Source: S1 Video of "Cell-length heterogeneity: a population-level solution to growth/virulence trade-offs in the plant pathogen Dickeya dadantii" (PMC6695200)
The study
The authors inoculate cut potato tubers with a clonal culture of the soft rot bacterium Dickeya dadantii and examine the shape and behaviour of the bacterial cells in the infected tissue. They call cells shorter than 10 µm short cells and cells longer than 10 µm filamentous cells.

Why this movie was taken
It is part of the motility tests. Decayed tuber tissue containing a mixture of short and filamentous cells was collected (24 h after inoculation according to the caption; 48 h according to the text and methods, which place the sample at the surface centre of the infection), resuspended in sterile distilled water and viewed under a fluorescence microscope at 400× magnification. According to the methods, the bacteria carry gfp under the constitutive nptII promoter, so all bacterial cells should appear green. Single panel, recorded by screen capture for at least 30 s; many frames are duplicates. No clock or scale bar is visible in the frames shown, and the frame interval is not given.

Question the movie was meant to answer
Do the bacteria move in water, and how does the movement of individual cells compare across cell lengths?

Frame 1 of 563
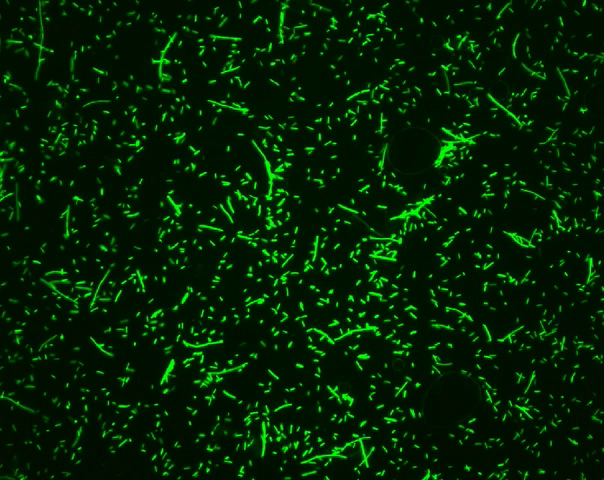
The bacteria here are *Dickeya dadantii* taken from rotting potato, a pathogen known to macerate tuber tissue with secreted pectinases and to swim with flagella spread over the cell body. A short cell normally elongates, divides at its middle and separates. A filament arises when elongation continues while division is blocked, although this magnification cannot distinguish one undivided cell from an unseparated chain.

The population is now clearly mixed: short rods vastly outnumber the long cells, some of which are ten or more times a rod's length. Many filaments are gently bent, so their envelopes seem to have some flexibility. Constitutive GFP marks both forms, so brightness reports protein content and focus, not motility. One thin, faint filament may hold less GFP or lie out of focus. Most cells are dispersed, but some filaments and rods cluster together, including beside a faintly outlined round body, probably a starch grain, droplet or bubble.

Water supplies few nutrients, so swimming would draw on existing flagella and stored energy. The test is whether filaments still propel themselves, since a longer body adds drag but may also carry more flagella. One frame cannot show movement; directed paths that differ between neighbours would indicate swimming, whereas jitter suggests Brownian motion and shared displacement suggests flow.

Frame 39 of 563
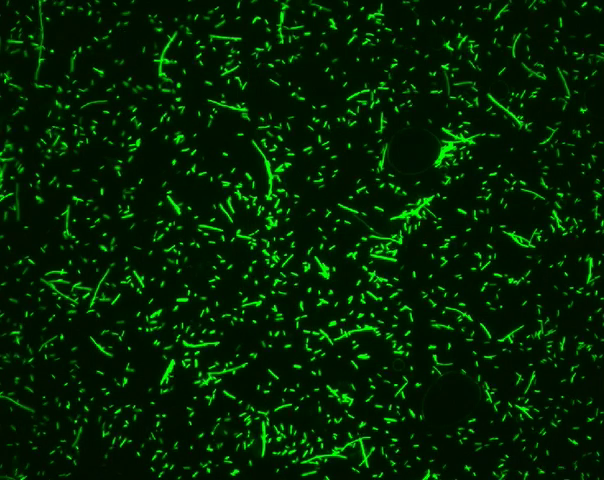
One filament near the centre is already swimming, while most other long cells stay where they were. It swings from nearly upright to a slant, then slides along its own axis by roughly four-fifths of a body length into a group of short rods. The rods pile over its leading half and hide it, so the cell looks shorter, although its full length has not changed. Lengthwise progress by so long a cell fits flagella along the body pushing together.

Free rods do share a slow drift, so the water is not perfectly still. That drift covers only about a fifth of the filament's distance and runs in another direction, so a current does not explain the filament's travel.

A few short rods swim too: one leaves a small group of rods beside the lower small round body and runs about three rod lengths between frames 15 and 29. Most free rods only jitter, turn and drift, which Brownian motion and the current could explain. The still filaments and round bodies hold position and may be stuck to the glass, so stillness alone does not show that a cell lacks working flagella.

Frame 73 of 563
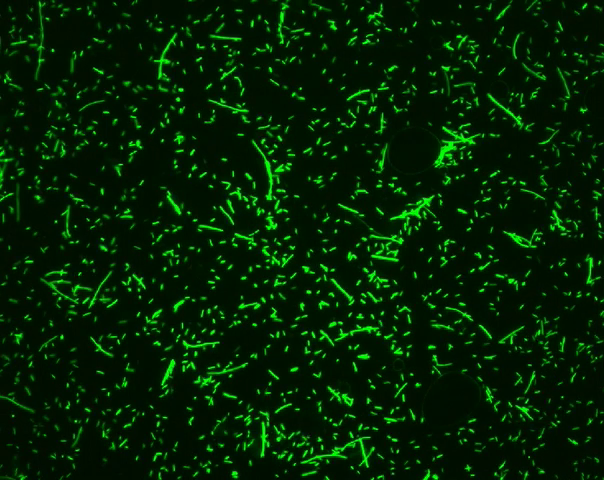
The central filament keeps swimming: it slides out through the clump of short rods, and both ends advance by roughly one body length along its own axis. The rods are left behind at its trailing end, so they were neither holding nor pushing it.

Neighbouring filaments and the round bodies stay in place. Free rods drift slowly together, but they cover only about a tenth of the filament's distance, so the current is far too weak to carry it. Lengthwise progress in a fairly constant direction is also unlike diffusion of so long a cell, and fits flagella along its body bundling and pushing together.

At least one short rod swims as well, passing along a tangle of filaments by more than three rod lengths between frames 40 and 52, much faster than the filament. Far to the filament's left, a thick rod, or a pair lying together, turns markedly with little travel. Length alone therefore does not decide which cells move, though most other filaments remain still, perhaps stuck or inactive.

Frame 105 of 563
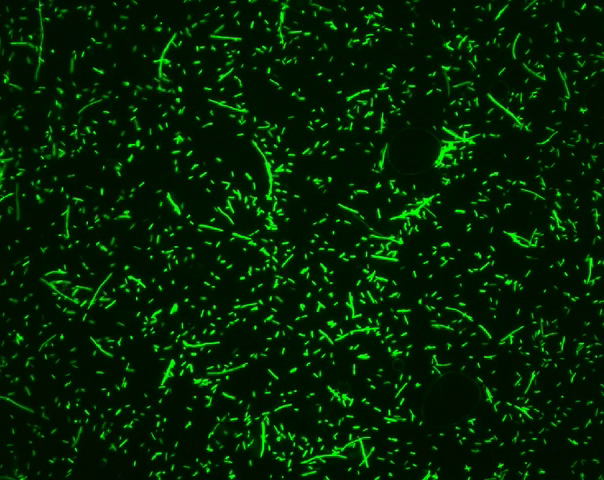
The central filament, which looks like the same cell as before, keeps swimming but a little more slowly, and it now turns as it goes. Its centre advances by about three-quarters of a body length, and its axis swings steadily by 35 to 40 degrees, from a slant to nearly upright. Forward progress fades toward the end, leaving mostly rotation. Neighbouring filaments hold their positions, and the slow common drift of the free rods is much weaker and points another way.

Movement largely along the filament's own axis continues to favour flagellar swimming. The curve probably means that thrust is uneven along the body, or that drag near the glass or contact with rods deflects it. A short piece angled at its lower end is probably a rod lying against it; such crowding could also slow it. In *E. coli*, cells doubled in length by blocking division keep normal motility [PMC6877613], whereas another route to filamentation brings loss of flagella and swimming [PMC9095652], so motility need not follow length alone.

A short rod crosses open water between frames 80 and 91, covering about five rod lengths, so some short cells swim much faster than this filament.

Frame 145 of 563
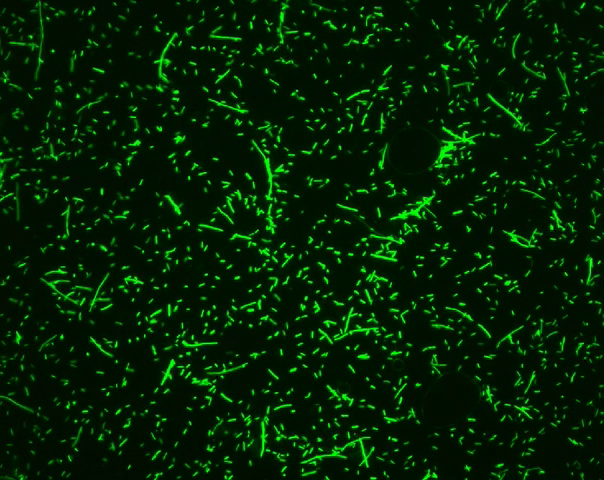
The moving filament advances roughly another half body length along its own axis until its lower end reaches a stationary filament lying across its path. Lengthwise progress then nearly stops, and the cell pivots past upright to lean the other way, continuing its earlier direction of turning. Flagella that keep pushing after the leading end is blocked would probably turn forward thrust into rotation like this. Contact forces or a brief adhesion could also pivot it, and the two cells may overlap at different depths rather than truly collide. The crossed filament barely shifts, so it is probably held to the glass.

The short angled piece at the moving cell's lower end is left behind, supporting the view that it was a separate rod. Short rods keep rearranging nearby, and a few other long cells swing slightly without travelling, which could be Brownian motion. Sustained travel is still clearest in this one filament, while crowding and attachment limit the test for the others.

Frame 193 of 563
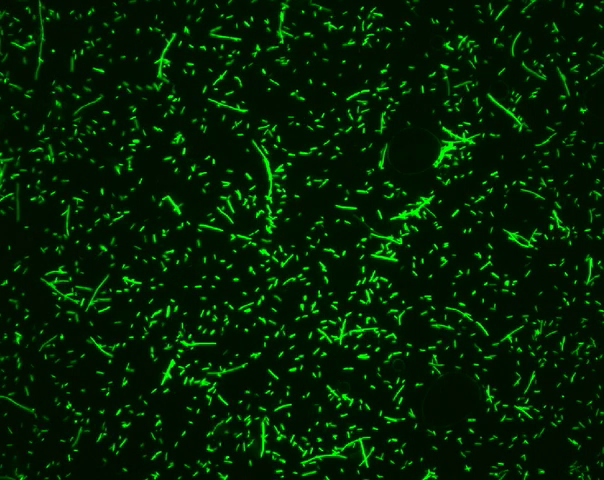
The moving filament slides across the stationary filament that seemed to stop it, so that cell was not a solid barrier. At first the mover stays near the crossing and leans a little further, then its rotation reverses and it swings back almost upright. Only then does it resume travel along its own axis, by roughly a third of its visible length, leaving its leading end beyond the crossed cell. The crossed filament barely shifts, so the mover probably passes at a slightly different depth; this weakens the earlier idea that blocked thrust caused the pivoting.

Pausing, realigning and then moving on in the same general direction fits continued flagellar propulsion with a temporary loss of coordinated thrust, although release from a weak contact could look the same. By contrast, a shorter elongated cell above it turns slowly by about 15 degrees without travelling, which Brownian rotation could explain. Most other long filaments remain in place while rods rearrange around them.

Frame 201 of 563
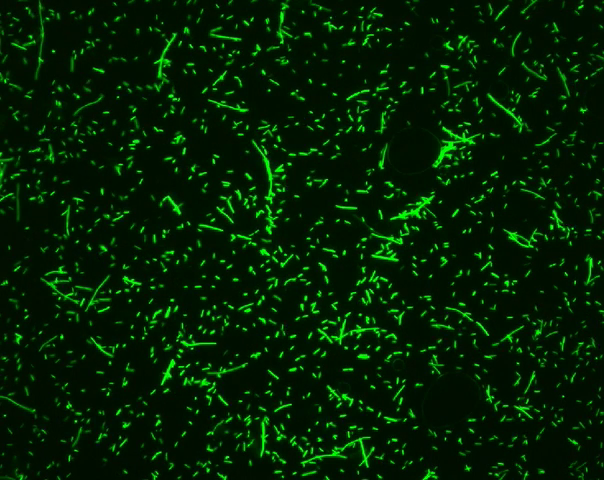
The population changes little over this short interval: some free short rods shift slightly or turn, while the long filaments and round bodies hold position. The filament that had been travelling stays where it crosses its neighbour, nearly upright, with no clear advance. This need not mean its flagella have stopped. At its earlier average pace, it would cover only a small fraction of its length in so few frames, so a pause and slow progress look the same here.

Several rods fringing the large curved filament near the centre also keep their places while rods in open water rearrange. They are probably stuck to the glass or to that filament, so short cells too can be immobile for reasons other than lacking working flagella. The small shifts of the free rods could be swimming or Brownian motion, and this interval adds no fair comparison of speed across cell lengths.

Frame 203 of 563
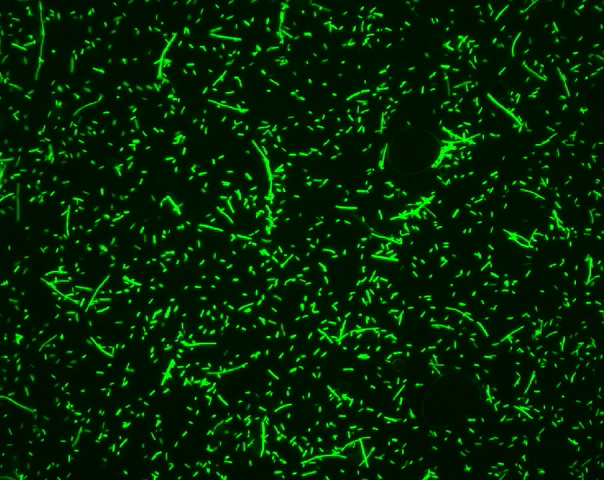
The bacteria show no clear movement over these two frames: short rods, long filaments and the round bodies all keep their arrangement, and any displacement is too small to separate from flicker. The filament that had been travelling still lies nearly upright across its neighbour. Because this recording contains duplicated frames, such a brief stillness cannot show that flagella have stopped or that the rods have lost motility.

Even free rods, which thermal motion should always jostle, barely shift, so the interval is probably too short to reveal either swimming or Brownian motion. It therefore leaves the earlier evidence for self-propulsion in the one filament unchanged and adds nothing to the comparison across cell lengths.

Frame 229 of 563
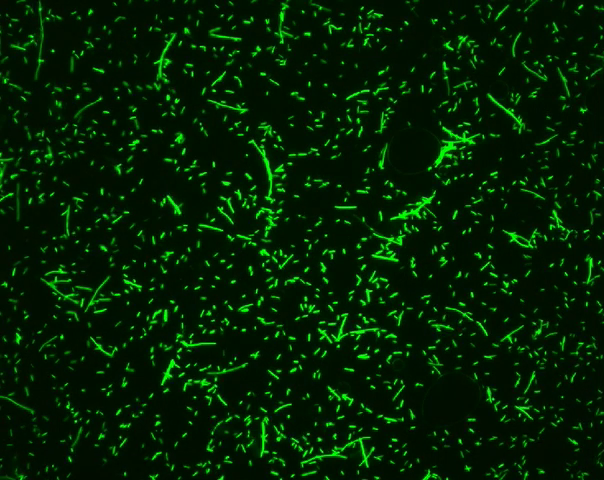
Short rods carry the movement over this interval, and at least two of them clearly swim. One runs about three rod lengths along its own axis between frames 202 and 213, and another about five between frames 204 and 228, each passing neighbours that hardly move. Runs this straight and long are not Brownian jostling. Most other free rods jitter and turn while drifting slowly together, which Brownian motion and a weak current can explain. Nearly all the long filaments and the round bodies hold position.

Contacts between cells also loosen. A bent shape left of the large curved filament loses its hooked end, leaving a straight cell, so the hook was probably a separate rod lying against it. Rods lined up below the curved filament's lower end rearrange, while several along its side keep their places, which suggests that they are held more firmly.

The filament that had been travelling leans slightly more over its neighbour and, if anything, slips back a little. Its progress has stalled; weak or poorly coordinated flagellar thrust, contact with the crossed cell, or Brownian rotation could each explain this.

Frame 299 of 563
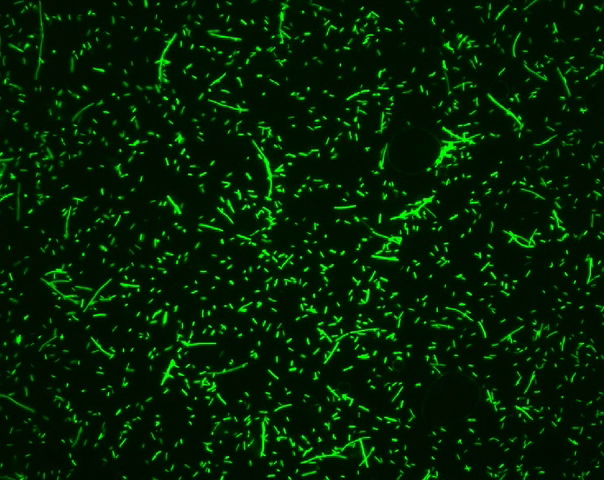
The travelling filament resumes swimming after its stall. For roughly the first half of the interval it stays over its neighbour, only rocking between slanted and nearly upright. It then advances lengthwise by close to one body length, until only its trailing end lies at the crossed filament. The neighbour hardly moves, so the mover probably passes at another depth.

This stop and restart, with travel continuing in the same general direction, makes exhausted motility an unlikely cause of the stall. Probably its flagella regained coordinated thrust or a weak contact let go. It rocks as it travels, possibly from uneven thrust along its body, though Brownian rotation may add to this.

Short rods swim too: between frames 257 and 283 two of them each run more than four rod lengths through open water, several times faster than the filament. To the filament's right, two long cells that lay nearly end to end separate slightly as the lower one turns, widening the gap between them. Most other free rods jitter with a slow common drift, while most filaments stay put.

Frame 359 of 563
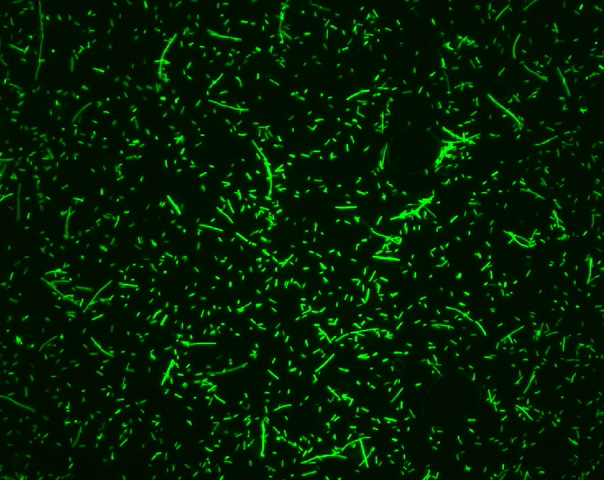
The travelling filament swims clear of the cell it had been crossing, but at a slower and less even pace. Early on, its trailing end comes off the neighbour while its axis swings from steep to a shallow slant. Progress then nearly stops as the axis swings partly back, and later the cell creeps forward, mainly along its own axis. In total it covers only about half a body length, still in the same general direction. That persistence fits flagellar thrust. The swings while progress pauses probably reflect uneven or poorly coordinated thrust along the long body, with Brownian rotation adding to them. Because the slowdown continues after the cells separate, contact alone does not explain it.

One short rod runs about ten rod lengths along a curved path between frames 312 and 334, a clear case of swimming and far faster than the filament. To the filament's right, the two long cells lying end to end close the gap between them as the lower one turns back into line, so they now look like one continuous filament. Most free rods only jitter and drift slightly, and most other filaments stay in place.

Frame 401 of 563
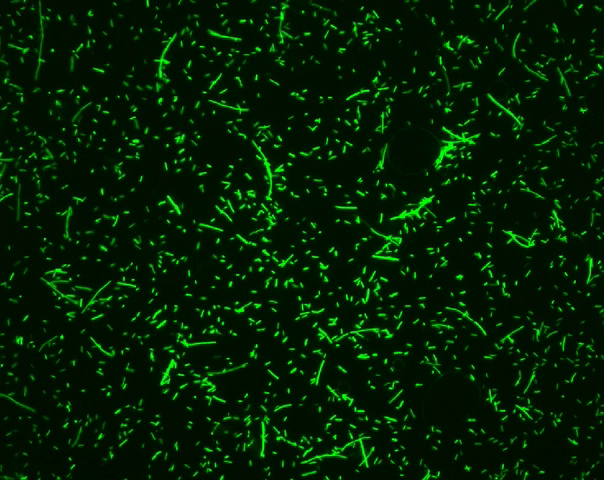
The travelling filament turns while it creeps on. Its axis swings back from a slant to nearly upright, by roughly 25 to 30 degrees and mostly early in the interval, while its centre advances by about two-fifths of its length, nearly all of it along its own axis. That progress keeps its earlier direction, so weak flagellar thrust probably continues, although Brownian motion may supply much of the turn. The cell also looks slightly longer, too quickly for growth, because its leading end overlaps rods that lay just beyond it. Drag from them might slow it, although it was already slowing beforehand.

Two short rods swim past at several times this pace: one runs about five rod lengths between frames 378 and 391, the other nearly four between frames 386 and 397. Other free rods jitter or drift slightly, and most long filaments hold their places. This filament's swimming is intermittent, so one momentary speed would poorly represent how motility depends on cell length.

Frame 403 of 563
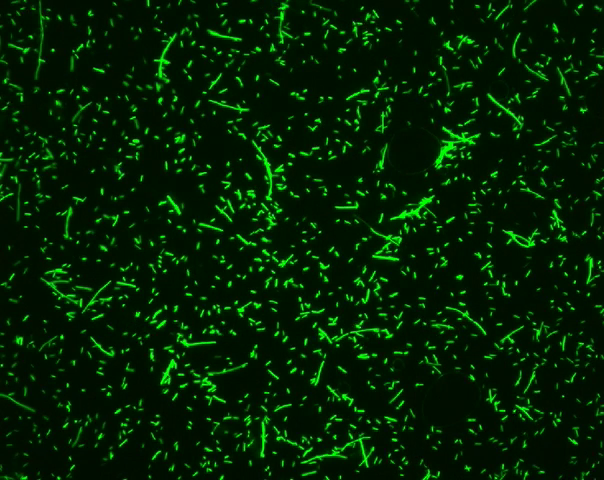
One short rod swims in this brief interval. It had lain beside another rod just below the right end of a straight filament, right of and below the large curved one. It now projects from that filament's end, more than two rod lengths away, while the rod beside it stays behind. A typical free rod shifts by only a small fraction of its length in the same time, so this jump is far too large for Brownian motion or the weak current and fits flagellar swimming. The straight filament has hardly moved, so the projecting piece is the rod passing over or against it rather than a bend.

Other free rods shift or turn very little, and the long filaments and round bodies hold their places. At its recent slow pace the filament that had been travelling would cover too little distance to detect here, so its apparent stillness does not show that its flagella have stopped.

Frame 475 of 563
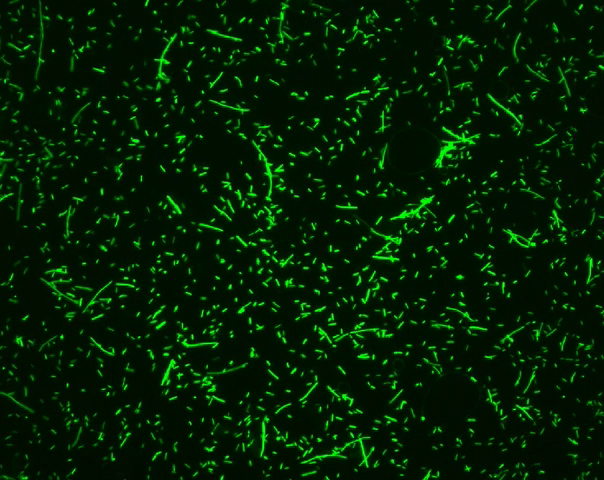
The travelling filament resumes swimming and covers about nine-tenths of a body length, still in its original direction. It advances fastest early on, while its axis swings from nearly upright to a clear slant. It then pauses and swings partly back before creeping onward in smaller steps. Free rods show almost no common drift here, so this second restart supports intermittent flagellar thrust over a current or Brownian drift. The cell also returns to its earlier apparent length, as expected once the rods at its leading end no longer overlap it.

To its right, the two long cells lying end to end come apart: the upper one keeps its angle, while the lower one swings to nearly horizontal. A single continuous cell could not do that, so apparent length can overstate true cell length, which matters for comparing motility.

Several short rods swim during the interval. The one that had reached the end of the straight filament runs on for about five rod lengths between frames 405 and 413, and another covers nearly six between frames 460 and 477. Most other free rods jitter in place and most filaments stay put.

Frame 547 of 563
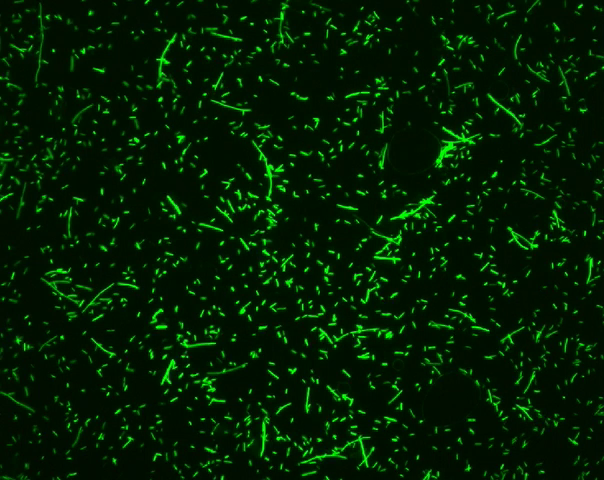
The travelling filament turns first and then swims on, so its propulsion is still intermittent near the end of the recording. For roughly the first two-thirds of the interval its centre hardly moves while its axis swings toward upright. Only afterwards does it advance lengthwise, by about a third of a body length, in its original general direction, while it finishes a turn of some 35 degrees. Brownian rotation or uneven flagellar thrust could explain the turn, and the late advance, small by itself, fits another return of coordinated thrust because it follows the earlier pauses and restarts. Its visible length rises slightly and then falls back, probably through tilt or a rod touching its trailing end.

Short rods swim much faster at the same time: one runs more than five rod lengths between frames 493 and 506, and another nearly five between frames 530 and 539. To the filament's right, the two long cells remain apart, and the lower one tilts by itself. Other free rods jitter with a slight common drift, and most other filaments stay in place.

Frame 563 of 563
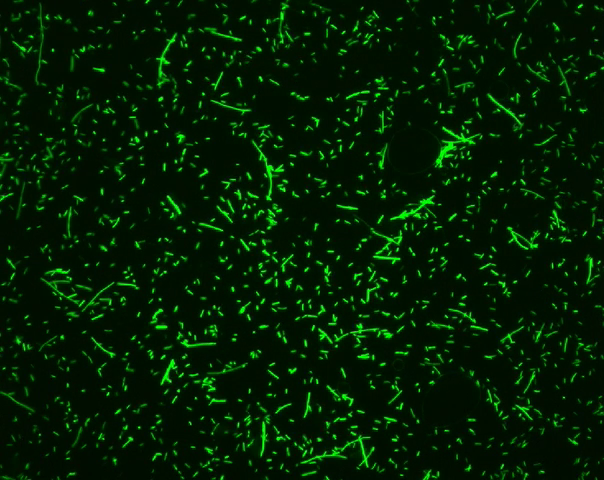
The travelling filament keeps creeping onward in its original direction as the recording ends. It advances roughly a fifth of its length, mostly along its axis, and tips by less than about 10 degrees. So small a step could be Brownian by itself, but it continues the advance seen just before, and free rods show almost no common drift now, so flagellar thrust probably persists.

A short rod swims past other cells far more quickly, covering nearly eight rod lengths between frames 544 and 559. Above the filament, a shorter elongated cell turns closer to upright while a rod lies across its upper end, making an L-shape; this is more likely contact between two cells than one cell bending. Most other long filaments and the round bodies stay put.

Overall, some short rods and at least one longer cell swim, so length does not abolish motility. The quickest cells seen are all short rods, but most rods only jitter and many filaments may be stuck, so how speed varies with length remains unsettled.

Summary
The sample is a mixture of short rods and filaments of *Dickeya dadantii*, a pathogen known to swim with flagella over its cell body. Filaments probably arise when growth continues without division. Most rods jitter, turn and drift slightly, and most filaments and the round bodies hold their places. A small number of short rods swim in fast, directed runs throughout the recording.

One filament near the centre (probably the same cell throughout) travels about six body lengths between frames 1 and 563, much of it along its own axis. It swims from the start, sliding through a clump of short rods by frame 73, and reaches a stationary filament by frame 145. It lingers at that crossing, making only a small advance, through frame 229 and resumes by frame 299. It clears the crossing by frame 359, creeps to frame 401, travels again by frame 475 and creeps on to the end. Intermittent flagellar thrust is the likeliest cause. Free rods do share a slow drift, strongest early and almost gone late, but it is several times slower than the filament's advances and often runs in another direction, so a current does not explain the travel. No growth or division was seen. Clock times are unavailable, so events are given by frame.

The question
Yes, some bacteria move in water, and the movers include both short and longer cells. Short rods make straight or gently curved runs of about three to ten rod lengths within roughly 10 to 25 frames (for example frames 80–91, 204–228, 312–334, 460–477 and 544–559), past neighbours that stay put. Brownian motion and the slow drift cannot explain such runs. The one swimming filament needs about 34 frames for its best body length, roughly four rod lengths, so these rods move several times faster. Most free rods show only jitter.

This does not establish a relation between speed and length. Only one longer cell clearly travels, the rod runs were picked out because they were fast, many filaments may be stuck to glass, and apparent length changes with contact. Without a scale bar it is also unknown whether the travelling cell, about four rod lengths long, exceeds the 10 µm limit for a filament. In *E. coli*, cells doubled in length by blocking division keep normal motility [PMC6877613], while another route to filamentation removes flagella and swimming [PMC9095652]. Tracking many free cells of known length, with non-motile controls, would be needed.

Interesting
1. *Intermittent filament travel beside fast rods.* The filament stalls, turns and restarts around frames 193–299 and 401–475, while individual rods run without such long pauses. Flagellar bundles along a long body may lose and regain coordination; brief contacts could do the same. I am fairly confident that it swims, but not of the cause of its pauses. Test: label flagella in free filaments and compare a flagellar motor mutant.

2. *Reversible end-to-end contact.* A long curved "filament" is two separate pieces in frame 1, which come nearly end to end around frames 193–229, look continuous in frames 359 and 401, and swing apart by frame 475. Starting apart makes fresh division unlikely and suggests a chance or weakly adhesive contact. I am nearly sure there are two cells. Test: membrane stain and focal stacks, counting contacts against chance.

3. *Persistent clusters.* Rods and filaments stay gathered beside the upper round body and along the large curved filament throughout. They may adhere to plant debris or to each other, or simply be trapped on the glass; I am unsure. Test: stain starch and matrix, apply gentle flow, and compare adhesin mutants.

